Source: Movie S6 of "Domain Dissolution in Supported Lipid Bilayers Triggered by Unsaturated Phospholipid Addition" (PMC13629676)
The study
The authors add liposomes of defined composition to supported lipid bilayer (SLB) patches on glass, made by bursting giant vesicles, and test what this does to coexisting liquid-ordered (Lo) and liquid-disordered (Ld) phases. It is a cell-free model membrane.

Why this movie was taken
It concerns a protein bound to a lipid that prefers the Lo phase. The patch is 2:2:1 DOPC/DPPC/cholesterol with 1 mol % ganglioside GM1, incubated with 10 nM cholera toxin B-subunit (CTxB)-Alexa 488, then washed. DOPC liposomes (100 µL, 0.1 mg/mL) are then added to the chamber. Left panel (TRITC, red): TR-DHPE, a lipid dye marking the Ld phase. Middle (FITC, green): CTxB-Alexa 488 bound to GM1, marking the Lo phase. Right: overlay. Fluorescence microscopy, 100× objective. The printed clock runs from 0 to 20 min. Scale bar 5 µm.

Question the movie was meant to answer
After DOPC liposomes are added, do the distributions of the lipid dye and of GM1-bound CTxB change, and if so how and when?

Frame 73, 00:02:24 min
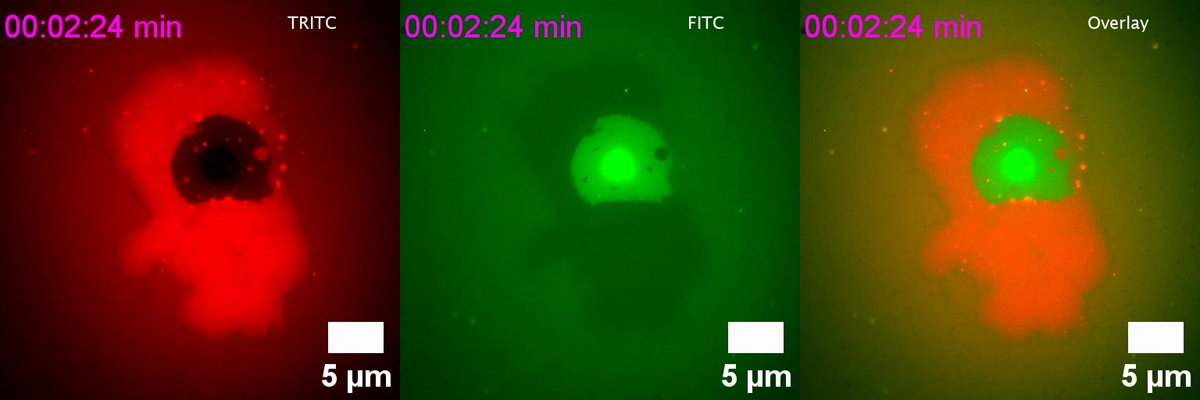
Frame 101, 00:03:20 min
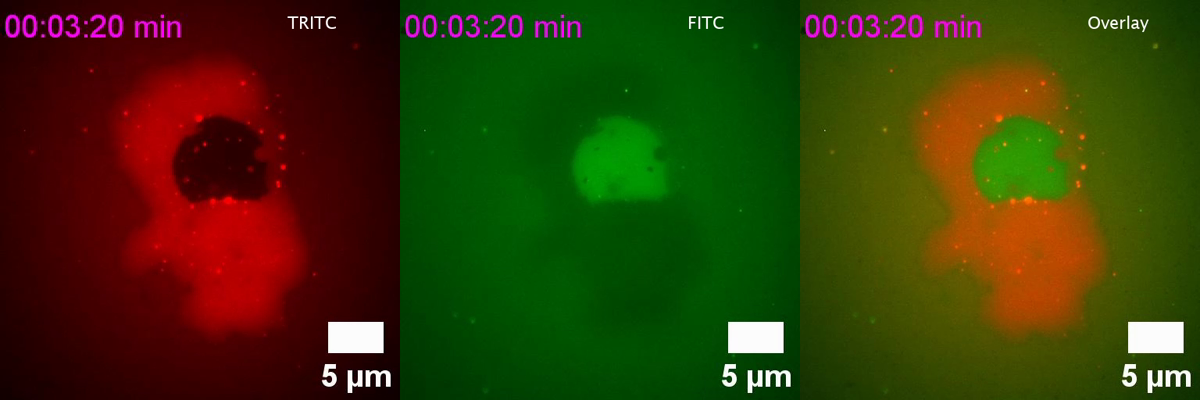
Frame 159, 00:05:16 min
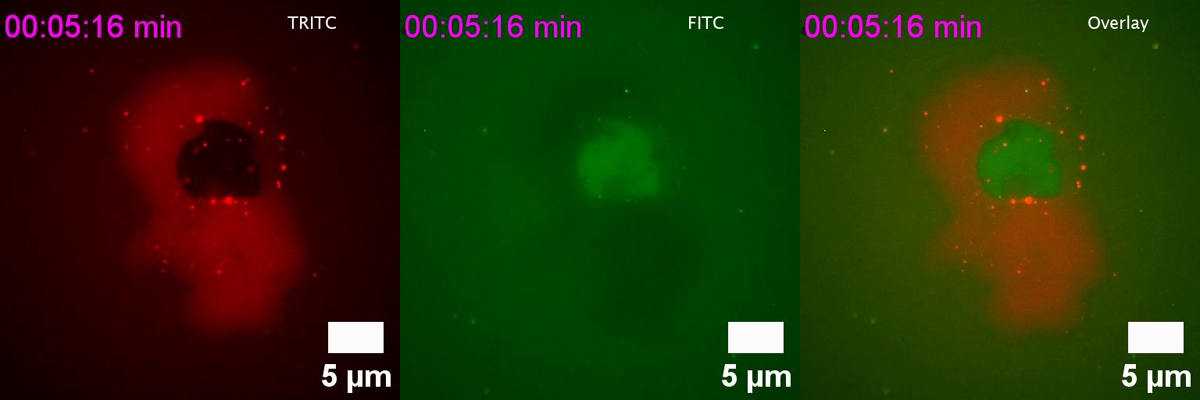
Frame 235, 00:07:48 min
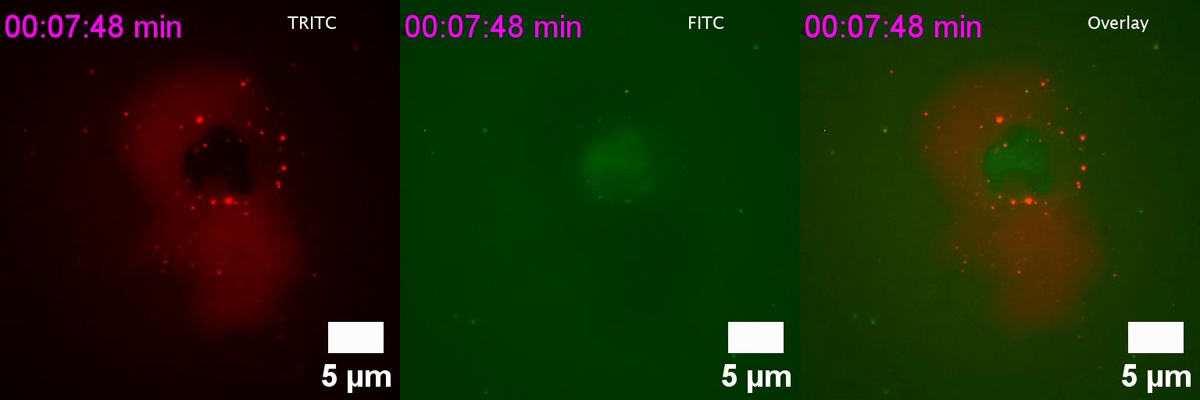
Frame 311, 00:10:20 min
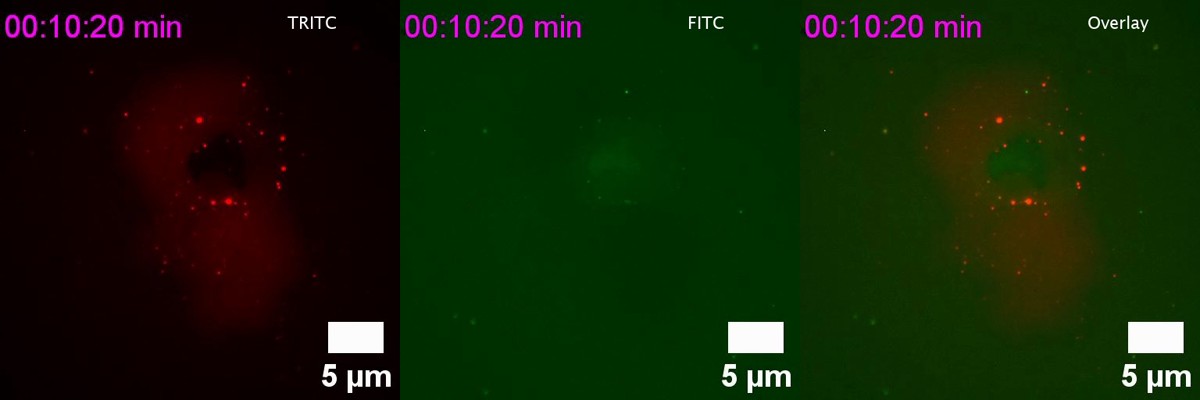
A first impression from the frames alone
Dissolution through a long-lived intermediate state, suggesting the two leaflets lose order separately. Frames: the fully ordered state (high CTxB, darkest TR-DHPE) retreats as a round core and is gone by 03:04. It leaves an intermediate state (moderate CTxB, partial dye exclusion) that keeps the old irregular outline and takes about 14 min more to vanish. Three levels coexist at 01:44-02:48: core, annulus and old Ld. Established: in a supported bilayer the glass-facing leaflet can be slower, and Lo in the two leaflets is normally in register. Inference: DOPC addition may strip order from the upper leaflet first, exposing a transient state that is ordered in the lower leaflet only. That would be a visible loss of leaflet registration driven by lipid supply. A DPPC-rich solid left after cholesterol loss is the main rival.

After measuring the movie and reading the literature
One toxin-decorated ordered membrane patch dissolves in two steps
In the one movie available, an ordered membrane domain carrying cholera toxin B first gave way, behind a sharp inward-moving front, to a half-way state that kept the old outline and shrank away over roughly eleven more minutes; the cause, including whether one leaflet lost order before the other, is untested.

Tests the mechanism needs are missing: no second CTxB movie, no GM1-only control, no leaflet-selective label, no FRAP within the stages, no bleaching control. What follows separates what is seen, in one domain of one patch, from cause.

Seen. After DOPC addition, a sharp front runs inward from the edge of the toxin-marked ordered domain. Inside it TR-DHPE is 2-5% of the disordered phase and CTxB is bright; behind it, dye is about a quarter of the disordered level and CTxB about twice it, uncorrected for background. The core rounds up and is gone by 176 s. Its last remnant stands out in unclipped pixels of both channels with opposite sign, so clipping did not create it. The intermediate state then holds dye at 0.20-0.27 of Ld at the domain middle until at least 848 s while being eaten from a notch and the sides.

Counts. The front occurs in 1 of 1 CTxB movie and in 0 of 2 quantified DOPC-added movies without CTxB, where dye in the ordered phase rises as one population. This suggests, but cannot show, a role for GM1/CTxB.

Untested causes. I slightly favour toxin-GM1 condensation of the core over ordinary or depleted Lo. Against it, the intermediate is far more stable than Lo in S1, and ordered membrane in S4 reads as low as 0.05, so cross-movie dye levels are a weak standard. The leaflet reading remains possible: a 0.25 dye level fits a glass-biased dye, as found for labelled PE, but that bias takes hours and was measured with another label; CTxB on the exposed leaflet is still enriched when the plateau begins; and lipid is argued to enter at open edges. CTxB contrast halves a median 288 s before dye contrast, which looked like upper-leaflet-first loss. However, CTxB in the domain is linear against Ld with a large negative intercept, as a constant preference over a fixed background would give, so I do not count it. A DPPC-rich solid is equally open.

The paper reports only slow disappearance and attributes it to crosslinked toxin; Fig. 11 could not be viewed. The nearest paper opened, PMC10257014, shows DOPC-driven asymmetric intermediates in hemifused vesicles, and unregistered states are predicted. New is the two-step, sharp-front dissolution itself, seen once. Leaflet-selective quenching at 3-6 min, with GM1 alone and with CTxB, would decide.

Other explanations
(1) Upper leaflet loses order first, lower stays ordered (first reader; about 25%). No leaflet-selective test exists. For: a discrete intermediate level, a pinned outline, and a dye level (about 0.25) that fits if 75% of TR-DHPE is glass-side, as PMC13220268 found for tail-labelled PE at equilibrium. Against: an equal split predicts about 0.5; that equilibrium has a 3.1 h half-time and TR-DHPE is headgroup-labelled; CTxB, bound on the exposed leaflet, is still at least twofold above Ld when the plateau begins; the CTxB-before-TR order (288 s) can be a background effect; S1 and S2 lack the step; the paper argues lipid enters at patch edges, where both leaflets are open. (2) DPPC-rich solid or three-phase path as cholesterol leaves (about 25%). For: ragged pinned shape, constant dye exclusion, slow loss; domains persist when the liposomes carry cholesterol. Against: CTxB declines across the whole remnant rather than staying trapped, though bleaching or background could mimic this; not seen in S1 or S2. (3) The paper's slow crosslinked CTxB plus substrate pinning alone (about 10%): explains lag, not by itself a third level in the lipid-dye channel. (4) Clipping or focus (about 5%): unlikely, because the step is in unclipped pixels of both channels with opposite sign.

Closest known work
Nearest opened: PMC10257014 (opened at passages): hemifused DOPC and DPPC:cholesterol GUVs form transient asymmetric domains with dye at about half level, DOPC disordering the opposite ordered leaflet. Same: a DOPC-driven intermediate level. Different: free vesicles, hemifusion, no glass, no CTxB. PMC13629676 (source, opened): same movie, reports slow disappearance only. PMC13751941 (review, opened at passages): induced order across the midplane, and models predicting registered ordered, registered disordered and unregistered states together; the proposed leaflet state is known in principle. PMC13220268 (opened at passages): labelled PE 75% glass-side at equilibrium. PMC8209009 and PMC5422513 (abstracts only): CTxB enlarges GM1 domains in cells; CTxB binding depends on GM1 partitioning. PMC6818166 was not available. Left as new: the sharp-front, two-level dissolution of a CTxB-decorated supported domain, seen once.

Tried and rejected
Clipped smooth dome: rejected. Red display offset making the 0.25 ratio: rejected over 200-850 s by near-zero intercept. Frame repeats and drift: rejected. Two-step as a general feature of DOPC addition: not found in S1 or S2 with the histogram that shows it in S6. Half-dye test against the one-leaflet reading: not decisive, since PE can sit 75:25. CTxB losing preference before TR exclusion ends: measured (288 s), then not kept as evidence because a fixed green background explains the straight line. Cross-movie Lo/Ld dye level as a standard: weak, S4 reads 0.05 and S1 0.2-0.3. Front kinetics as proof of transport limitation: not kept.

